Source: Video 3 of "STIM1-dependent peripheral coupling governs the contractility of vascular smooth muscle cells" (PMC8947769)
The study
The authors delete Stim1 in smooth muscle of adult mice with tamoxifen-inducible Cre and ask what the protein does at sites where the sarcoplasmic reticulum (the internal calcium store) lies close to the plasma membrane, and in calcium signalling and artery contraction.

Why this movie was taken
It is the control recording for a comparison of local calcium signals with and without Stim1. One smooth muscle cell, freshly isolated from a mouse cerebral artery, is shown; controls are Myh11CreERT2:Stim1fl/fl mice injected with vehicle (sunflower oil). The cell is loaded with Fluo-4 AM, a dye that brightens when cytosolic calcium rises, and filmed by spinning-disk confocal microscopy (100x objective, 33 frames per second). No stimulus is mentioned. The display is false-coloured (blue, green); no colour key is shown, but the matching figure shows fluorescence relative to baseline (F/F0). Single panel labelled "Control"; printed clock 0.00 to 9.30 s; scale bar 10 µm.

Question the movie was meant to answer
Does calcium change over time in an unstimulated control cell, and if so where, how far does any change spread, and how long does it last?

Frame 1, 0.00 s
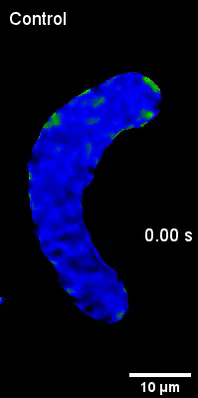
This smooth muscle cell from a cerebral artery keeps cytosolic calcium low by pumping it out across the plasma membrane and into the sarcoplasmic reticulum (SR). Where the SR lies within tens of nanometres of the plasma membrane, calcium can act locally. In arterial muscle generally, clusters of ryanodine receptors on the SR open together and release a brief calcium spark. The spark activates nearby BK potassium channels, hyperpolarizes the membrane, reduces calcium entry through voltage-gated channels and so favours relaxation. A cell-wide rise instead drives contraction through calmodulin and myosin light chain kinase. STIM1, an SR membrane protein known as a store-calcium sensor, may also help organize these junctions. This vehicle-treated cell still has it, so it sets the normal pattern of spontaneous signalling.

At the start the cell appears to be at rest: Fluo-4 is near its low level along the whole curved cell, roughly 45 µm long, with no strong focus or wave. Slightly higher patches lie mostly along the edge and toward one end. They could be weak subplasmalemmal calcium signals, but one frame cannot show whether they are transient, and ratio noise is greatest at the thin, dim cell margin. The fine interior mottling is probably also noise or uneven dye, not release.

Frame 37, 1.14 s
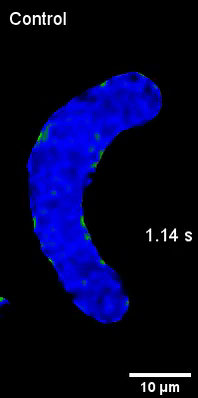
The cell fires several brief, local calcium releases without a stimulus, most likely calcium sparks from clustered ryanodine receptors on the SR. Fluo-4 is low mid-cell at 0.48 s, begins to rise near the concave edge at 0.51 s and by 0.54 s fills a band about 7-8 µm long that spans the cell's width and is slightly stronger on the concave side. As this band breaks up, a second focus appears at 0.63 s on the concave edge about 8 µm toward the upper end, grows inward by 0.66 s and fades by 0.75 s. Calcium spreading from the first site could have triggered the second, although two independent releases so close in time remain possible.

Each focus stays above half its peak for only about 0.1 s, so release stops quickly, and diffusion, buffering and SR reuptake then clear the calcium. A weaker, diffuse mid-cell rise fades more slowly and is still slightly above its starting level at 1.14 s. A smaller release at 0.99 s, about 6 µm across, lies in the lower part of the cell and weakens by 1.05 s.

In mouse cerebral artery muscle cells, sparks average about 3 µm wide at half height [PMC3536748], so these broad events probably involve several clusters. IP3 receptor release or calcium entry cannot be excluded without blockers. No wave reaches both ends and the cell does not visibly shorten.

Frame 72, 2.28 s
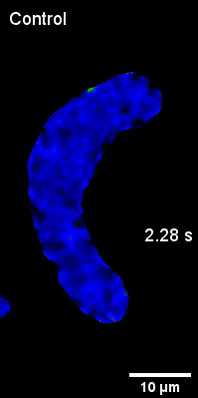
The cell fires another, weaker calcium release mid-cell and then returns to rest. Fluo-4 is low there at 1.38 and 1.41 s. At 1.44 s it rises in broken patches about 7 µm long, overlapping the lower part of the region that fired at 0.54 s but strongest on the convex side. At 1.47 s a smaller patch is also raised near the concave edge, several micrometres toward the lower end. The release is above half its peak for only about 0.06 s, and scattered spots, including one about 1 µm wide at 1.53 s, are its likely remnants and are mostly gone by 1.74 s.

The convex emphasis suggests that a different ryanodine receptor cluster led this time, so mid-cell probably contains several release sites. The small size could mean that fewer receptors opened, perhaps because the store or the receptors were still recovering from the releases a second earlier, but one event cannot show this.

By 2.28 s almost no raised patches remain. The diffuse mid-cell rise left by the earlier releases has also faded to the level of the ends, and the cell has not shortened, so calcium removal has caught up.

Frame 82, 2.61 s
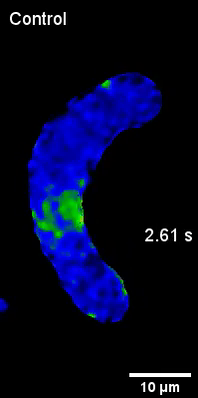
The cell fires a larger spontaneous calcium release mid-cell, led from the concave edge in the region that fired at 0.54 s, so this part of the membrane probably holds a recurrent discharge site where SR ryanodine receptors lie close to it. Fluo-4 is still low there at 2.55 s, without a clear build-up. By 2.58 s it is raised from the concave edge to the cell's middle, while the convex side is still near rest. By 2.61 s it is raised in a dense patch about 4 by 6 µm against the concave edge, with patchier signal reaching the opposite side. A rise within 0.03-0.06 s fits receptors opening together better than slow leak or entry.

The delay across the cell suggests calcium spreading from the concave side, perhaps with neighbouring clusters joining in. Sparks in retinal arteriole muscle likewise often spread across the cell's width [PMC2638024]. Both ends stay near rest apart from edge flicker, and the cell does not shorten, so the signal is still local.

This region had been quiet for about a second since the weaker release at 1.44 s, so any exhaustion of its receptors or store was short-lived. Decay is not yet visible.

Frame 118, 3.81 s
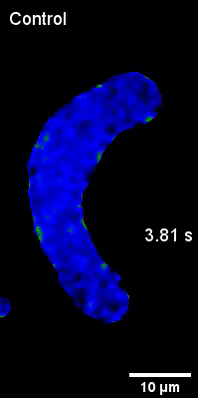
The cell clears the 2.61 s release and then fires an even stronger one from a neighbouring site. The 2.61 s signal is above half its peak for about 0.1 s and is reduced to weak spots by 2.73-2.82 s, so the ryanodine receptors probably closed quickly, while diffusion, buffers and SR reuptake removed the calcium.

At 3.24 s Fluo-4 begins to rise on the concave edge about 6 µm toward the upper end from the 2.61 s focus. At 3.27 s it forms a dense patch about 7-9 µm across, with the strongest signal so far at its core. The concave side peaks first, and the convex side reaches its weaker maximum about 0.1 s later, as calcium spreading from a concave source would do. The focus fades over about 0.15 s. Fluo-4 then rises again more weakly near the same edge at 3.48 s and in the interior at 3.57 s, so some clusters probably reopened.

Two adjacent sites firing 0.66 s apart suggests that the second still had a filled store and available receptors. By 3.81 s the patches are nearly gone, but a faint diffuse rise remains mid-cell and not at the ends, so full clearance is slower than the end of release. The cell does not shorten.

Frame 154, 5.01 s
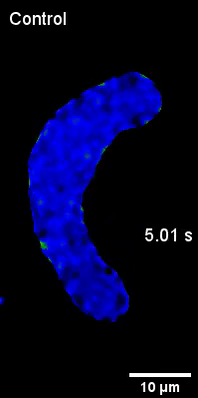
The cell fires again from the concave-edge site that discharged at 3.27 s, about one second later. Fluo-4 is low at 4.23 s apart from a faint diffuse rise left mid-cell. At 4.26 s it is raised in a compact patch about 6-7 µm long at that edge, and by 4.29 s in a dense patch about 10 µm across, as strong as the 3.27 s release. The same site can therefore recover within about a second.

The concave side falls to about half its peak rise by 4.35 s while the convex side is still rising slightly, so calcium probably spreads away from a concave source. At 4.41 s broken patches spread over about 10 µm, some reaching the convex edge. They could be calcium dispersing from the first release, a few more clusters opening, or both. By 4.59 s only scattered spots remain.

Behind this fast decline, a weak mid-cell rise falls by half in roughly 0.4 s and is still slightly above rest at 5.01 s. Release has then ended, and the slower part probably reflects buffers and pumps working on calcium already spread through the cytosol. Both ends remain near rest and the cell does not shorten, so even this strong release does not become a cell-wide wave.

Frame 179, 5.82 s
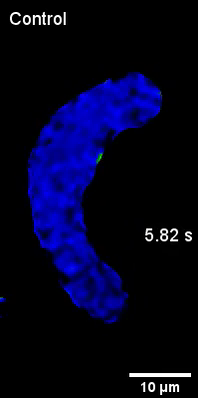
The cell returns to rest, so the strong release at 4.29 s did not trigger a follow-on wave or leave calcium raised for long. The weak diffuse rise mid-cell keeps falling and is level with the upper end by about 5.5 s, which fits pumps and buffers finishing the removal. A few weak interior spots remain at 5.01 and 5.13 s and are gone by 5.25 s. At 5.52 s a small group of spots in the lower part of the cell, from the convex edge inward, is present in only one frame and could be a minor release or noise. By 5.82 s Fluo-4 is low along almost the whole cell, and the cell has not shortened.

Another possible small release lies on the concave edge, about 7-8 µm toward the upper end from the 4.29 s focus. Fluo-4 is raised there in a strip about 4-5 µm long at 5.13 s, is near rest at 5.25 and 5.43 s, and is raised again in smaller spots at 5.55 and 5.82 s. A junctional ryanodine receptor cluster could be making small releases that fail to recruit its neighbours. However, the strip is gone in the next frame and the signal stays confined to the noisy margin, so noise remains at least as likely.

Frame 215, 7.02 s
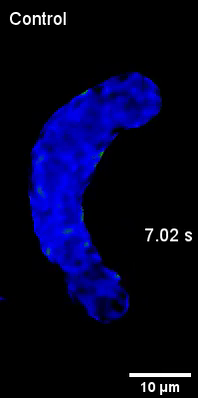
The cell makes two smaller mid-cell calcium releases after more than a second without a clear one. At 6.12 s Fluo-4 is raised in a spot on the concave edge, and at 6.15 s in a patch about 4 µm long there that reaches just inside the margin. It is gone from that place by 6.18 s. The patch lies between the foci of the 2.61 and 4.29 s releases, so a junctional ryanodine receptor cluster may have opened without recruiting enough neighbours to spread.

Fluo-4 then stays low until 6.90 s. At 6.93 s it rises in broken patches across the cell's width over about 8 µm, in the region that fired at 0.54 and 2.61 s. The patches are weaker by 6.99 s and only small spots remain at 7.02 s. Release probably lasted less than 0.1 s, and the weak signal at 7.02 s is its tail.

Both events are weaker than those at 3.27 and 4.29 s. A partly emptied SR or fewer available receptors could explain this, but the general fall in Fluo-4 signal through the recording could also make equal releases look smaller. Both ends stay low and the cell does not shorten.

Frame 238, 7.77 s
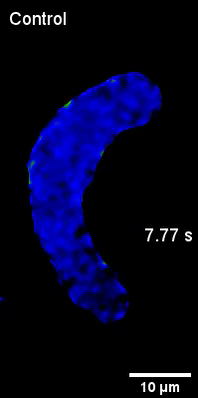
The cell clears what was left of the 6.93 s release and does not fire another broad one. The scattered interior spots have mostly gone by 7.08-7.14 s, and the faint diffuse rise mid-cell returns toward the level of the ends over the following half second.

One place on the mid-cell concave edge, within about 2 µm of the 2.61 s focus, lights up repeatedly. Fluo-4 is raised there in a spot about 1 µm long at 7.05 s, again at 7.14 s and again at 7.23 and 7.26 s, but near rest at 7.11 and 7.17 s. It is no longer distinct by 7.32 s. These are separate flashes rather than one lasting signal. A junctional ryanodine receptor cluster may be making small releases without recruiting its neighbours, and the return to one place favours this slightly, but margin noise could also produce it.

By 7.77 s the interior is at rest, with only edge flicker, and the cell has not shortened. The upper concave-edge spots shift by several micrometres between moments, which weakens the earlier hint of a fixed release site there.

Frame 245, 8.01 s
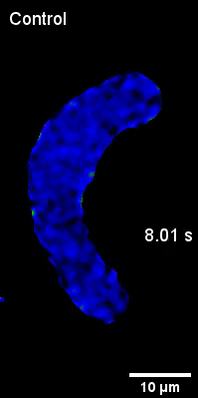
The cell stays at rest for this quarter second, with calcium removal still matching leak and entry. Fluo-4 remains low throughout the interior and no patch spreads across the cell, so there is no broad release like those at 2.61 or 4.29 s.

Most edge spots, including those on the convex side and near the upper end, vanish or move within 0.03-0.06 s. Sparks in arterial muscle usually take tens of milliseconds to half-decay, and this cell's clear releases stayed above half their peak for about 0.1 s, so this supports reading most edge flicker as noise.

The mid-cell concave edge is a possible exception. A spot about 1 µm long is present at both 7.92 and 7.98 s and is no longer distinct there at 8.01 s, while weak spots appear a few micrometres toward the upper end. Junctional ryanodine receptors there may be opening without recruiting neighbours, but the signal is too weak to establish this. A new convex-edge spot at 8.01 s cannot yet be judged.

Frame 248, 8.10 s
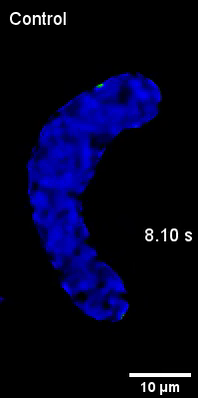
The cell stays at rest for this tenth of a second, with no release spreading from any site. Fluo-4 remains low through the interior and at both ends, and the cell does not shorten. Every recorded moment is compared here, so no broad release was missed.

The convex-edge spot at 8.01 s is gone by 8.04 s, which fits noise better than a spark, since its calcium would probably take longer to clear. A weak spot near the lower end at 8.07 s is also gone by 8.10 s.

At the mid-cell concave edge, the spot at 8.01 s gives way at 8.04 s to one about 2 µm toward the lower end, and neither persists at 8.07 or 8.10 s. This weakens the idea of small repeated openings at one junctional ryanodine receptor cluster, though neighbouring clusters cannot be excluded. The new, brighter spot on the convex edge near the upper end at 8.10 s is under 1 µm long and could be a beginning release or more margin noise.

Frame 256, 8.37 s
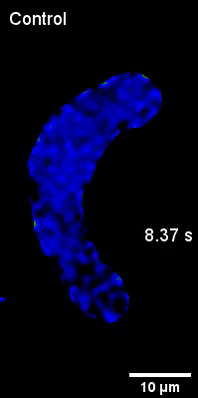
The cell stays at rest for another quarter second, with no release spreading inward from the membrane. Fluo-4 remains low through the interior, and the cell does not shorten. No frame shows a broad release like those at 2.61 or 4.29 s, or its remnants.

The convex-edge spot at 8.10 s is gone by 8.13 s, so it was not the start of a larger release and was probably noise. On the concave edge toward the upper end, a spot about 1 µm long at 8.19 s is absent at 8.22 and 8.25 s. A slightly larger one appears within about 1 µm of that place at 8.34 s and is gone by 8.37 s. A junctional ryanodine receptor cluster could be opening repeatedly, but loss within 0.03 s again fits margin noise better.

The darker mottling at the lower end at 8.37 s is probably also noise, since calcium removal would hardly act in such patches within 0.03 s.

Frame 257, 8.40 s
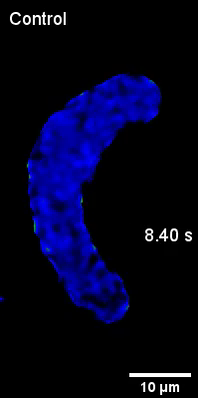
The cell remains at rest over this 0.03 s, with no release spreading inward from the membrane. Fluo-4 stays low through the interior and at both ends, and the cell does not shorten. The dark mottling at the lower end has largely filled in within one frame, which supports reading it as noise rather than local calcium removal.

Two weak edge signals persist in nearly the same places. One on the convex edge, below mid-cell, lengthens from about 1 to 2 µm; the other is at the mid-cell concave edge, near the focus of the 2.61 s release. Ryanodine receptor clusters at junctions there could be starting to open, but two frames at a noisy margin are weak evidence. Small new spots also appear elsewhere along both edges, including one just inside the convex edge and one on the concave edge below mid-cell. These could be early openings at several clusters or ordinary flicker; later frames must show whether they grow or join.

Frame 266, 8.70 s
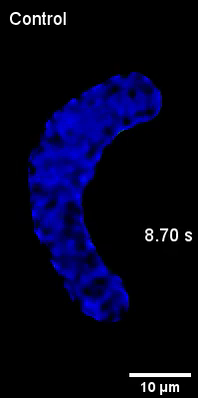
The cell does not turn the weak edge signals at 8.40 s into a larger release; calcium removal keeps the interior and both ends near rest, and the cell does not shorten. No frame in this interval shows a broad release like the one at 4.29 s.

The mid-cell concave-edge spot, near the 2.61 s focus, is the best candidate for a true small release: Fluo-4 is raised there at both 8.40 and 8.43 s and at rest by 8.46 s. The convex-edge strip has shifted by about 2 µm at 8.43 s and is gone by 8.46 s. The spot just inside the convex edge is replaced by others 1-2 µm away at 8.43 and 8.46 s. On the concave edge below mid-cell, spots at 8.52 and 8.58 s lie about 2 µm apart. A few ryanodine receptors could be opening without recruiting neighbours, but unrelated spots flicker along both edges, so noise remains more likely for most of these.

By 8.70 s almost all are gone, leaving a faint strip on the concave edge near the upper end.

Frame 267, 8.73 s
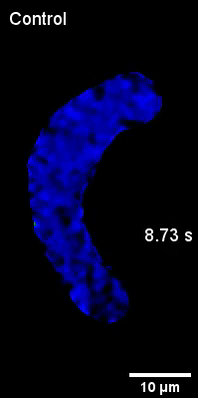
The cell stays at rest over this single 0.03 s frame, with calcium removal still matching any leak or entry. Fluo-4 is low throughout the interior and at both ends, and the cell does not shorten.

The faint strip on the concave edge near the upper end is gone. Calcium from a true spark would probably take longer than one frame to clear, so the strip was more likely margin noise than a junctional ryanodine receptor cluster opening. The adjacent edge now reads darker than its surroundings, and such a swing in both directions also fits ratio noise in the thin, dim margin better than local calcium removal.

One new spot, about 0.5 µm long, appears on the convex edge just below mid-cell. A few receptors could be opening there, but it does not reach into the cell, and one frame cannot separate it from the usual flicker.

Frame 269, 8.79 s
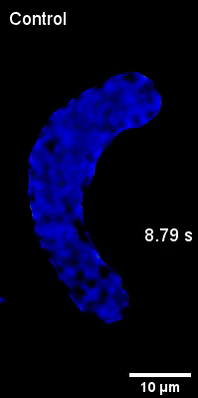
The cell stays at rest over these 0.06 s, with no release from any site spreading inward. Fluo-4 remains low through the interior and at both ends, so removal still balances leak and entry, and the cell does not shorten.

The convex-edge spot at 8.73 s is gone by 8.76 s, so it was probably noise rather than a spark. At 8.76 s four new spots, each about 1-1.5 µm or less, appear together at widely separated places: one on the convex edge and three on the concave edge, including one near the lower end. Nothing raised connects them, and by 8.79 s all have faded. Independent ryanodine receptor clusters could open by chance in the same frame, but they would be unlikely to clear together within 0.03 s, so noise in the dim margin fits better. The faint concave-edge spot below mid-cell at 8.79 s is equally uncertain.

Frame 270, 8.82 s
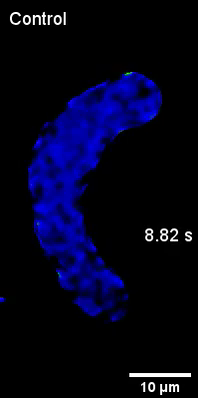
The cell stays at rest over this single 0.03 s frame: Fluo-4 remains low throughout the interior, no release spreads inward, and both ends keep their positions, so there is no sign of contraction.

The faint concave-edge spot below mid-cell is gone, while new small spots appear on the convex edge. The strongest, about 1 µm long, is near the upper end, and a smaller one lies well below mid-cell. Ryanodine receptor clusters could be starting to open there, but both spots hug the margin and need later frames to show whether they last.

At the same moment, dark notches break up the mid-cell concave edge, the upper convex edge and the lower tip. Membrane retraction or calcium removal would hardly act at so many places within one frame, so the ragged outline is probably ratio noise in the dim margin, which also weakens the case for the new spots.

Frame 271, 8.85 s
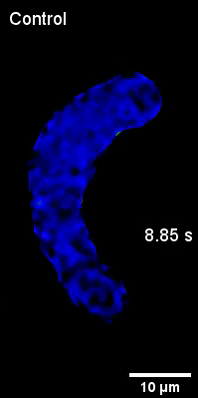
The cell stays at rest over this single 0.03 s frame: Fluo-4 remains low through the interior and at both ends, no release spreads inward, and the cell does not shorten.

The convex-edge spots at 8.82 s, near the upper end and well below mid-cell, are both gone, too fast for the usual decay of a spark. The notches along the edges have largely filled in, supporting noise in the dim margin rather than membrane movement or calcium removal.

One weak signal persists: on the concave edge toward the upper end, a faint spot strengthens within about 1 µm of its earlier place. A junctional ryanodine receptor cluster could be starting to open, but two frames cannot establish that. A faint new spot just inside the convex edge near mid-cell is equally uncertain.

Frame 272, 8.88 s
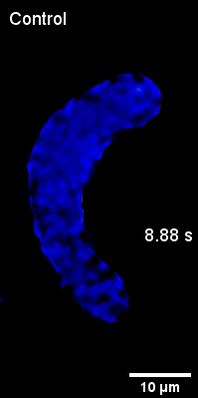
The cell stays at rest over this single 0.03 s frame, with calcium removal still matching any leak or entry. Fluo-4 remains low through nearly all of the interior, no release spreads, and the cell does not shorten.

The concave-edge spot toward the upper end, which had strengthened by 8.85 s, is gone, as is the one just inside the convex edge near mid-cell. Neither was the start of a larger release, and their loss within one frame fits noise better than spark decay.

At the mid-cell concave edge, a very faint signal present at 8.85 s now extends as a thin strip about 3 µm long, near the region that led the 2.61 s release. Junctional ryanodine receptors could be opening weakly there, but it does not reach inward and lies on the noisy margin. A new faint spot inside the upper end, under 1 µm wide, is away from the edge but seen in only one frame. New notches along the lower edges again suggest ratio noise.

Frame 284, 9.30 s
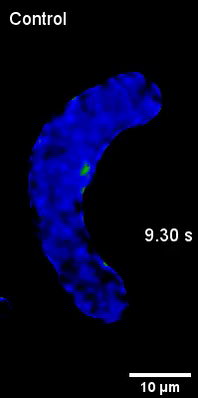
The cell may be starting another local calcium release as the recording ends. At 9.30 s Fluo-4 is raised in a compact patch about 2 µm long on the concave edge, a few micrometres toward the upper end from mid-cell, extending just inside the margin. A smaller spot lies about 5 µm below it. The patch is larger and more distinct than the recent edge flicker. It lies about 9 µm from the 2.61 s focus but within about 4 µm of the concave-edge site that fired at 0.66, 3.27 and 4.29 s, so a junctional ryanodine receptor cluster opening there is plausible.

A spot about 2 µm long at 9.24 s lies where the smaller spot is at 9.30 s, so this stretch of membrane is active in two successive recorded moments. Weak spots along it at 8.97, 9.03 and 9.21 s shift by several micrometres and are missing at 9.09 and 9.15 s, so they do not show a steady build-up.

The strip at 8.88 s and the spot inside the upper end were gone by 8.97 s, and convex-edge spots kept moving, which fits noise. Most of the cell stays at rest and it does not shorten. With no later frame, the patch's spread and duration remain unknown.

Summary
This resting smooth muscle cell keeps cytosolic calcium low through pumps in the plasma membrane and sarcoplasmic reticulum (SR), and breaks that rest with brief local releases. These are probably calcium sparks from ryanodine receptor clusters. In arterial muscle, sparks near the plasma membrane open BK channels and oppose contraction.

Fluo-4 rose strongly mid-cell at 0.54 s, with a second focus at 0.66 s, and again at 2.61, 3.27 and 4.29 s. The 3.27 and 4.29 s releases were the strongest and came from the same concave-edge site. Weaker releases appeared at 0.99 s (lower part of the cell), 1.44, 6.15 and 6.93 s. The strong signals fell below half their peak within about 0.1-0.15 s, so release stopped quickly; a faint mid-cell rise then took roughly another second to fade as calcium spread and was removed.

After 6.93 s the cell stayed mostly quiet, with edge flicker that is probably mainly noise (8.10, 8.73 s), until a small patch appeared on the concave edge at 9.30 s. No cell-wide wave or visible shortening occurred.

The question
The movie largely answers this for one cell. Calcium does change without a stimulus, mainly in the middle third of the cell and mostly from the concave edge. Strong releases rose within 0.03-0.06 s, covered about 8-11 µm along the cell and reached the other side more weakly, while both ends showed no matching jump. They faded to scattered spots within about 0.1-0.3 s, with a weak diffuse tail of about a second.

For comparison, sparks in control mouse cerebral artery muscle cells average about 3 µm wide and mostly last 40-90 ms at half height [PMC3536748], so these broad events probably combine several clusters. The display gives no amplitude scale, the 9.30 s patch has no recorded end, and edge noise obscures small events. One control cell cannot show what STIM1 does or which channel releases the calcium.

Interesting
1. Two neighbouring mid-cell regions, with centres about 6 µm apart, account for the strong releases: one at 0.54 and 2.61 s, the other near 0.66 s and at 3.27 and 4.29 s. The first may have triggered the second at 0.63 s. I am confident about the regions, less about triggering. Staining the same cell for ryanodine receptors and junctions, and adding ryanodine or an IP3 receptor blocker, would test sites and source.

2. The same site fired twice within about a second (3.27 and 4.29 s), yet later releases were small (6.15, 6.93 s). The SR may have been partly emptied, but few events and a falling signal make this uncertain. Long recordings with an SR calcium indicator and partial SERCA block would test it.

3. Overall Fluo-4 signal drifts down, even at the upper end where no strong release occurred. Resting calcium may have fallen, but bleaching or focus drift is at least as likely, and either could hide weak late releases. A ratiometric dye and different light doses would separate these.

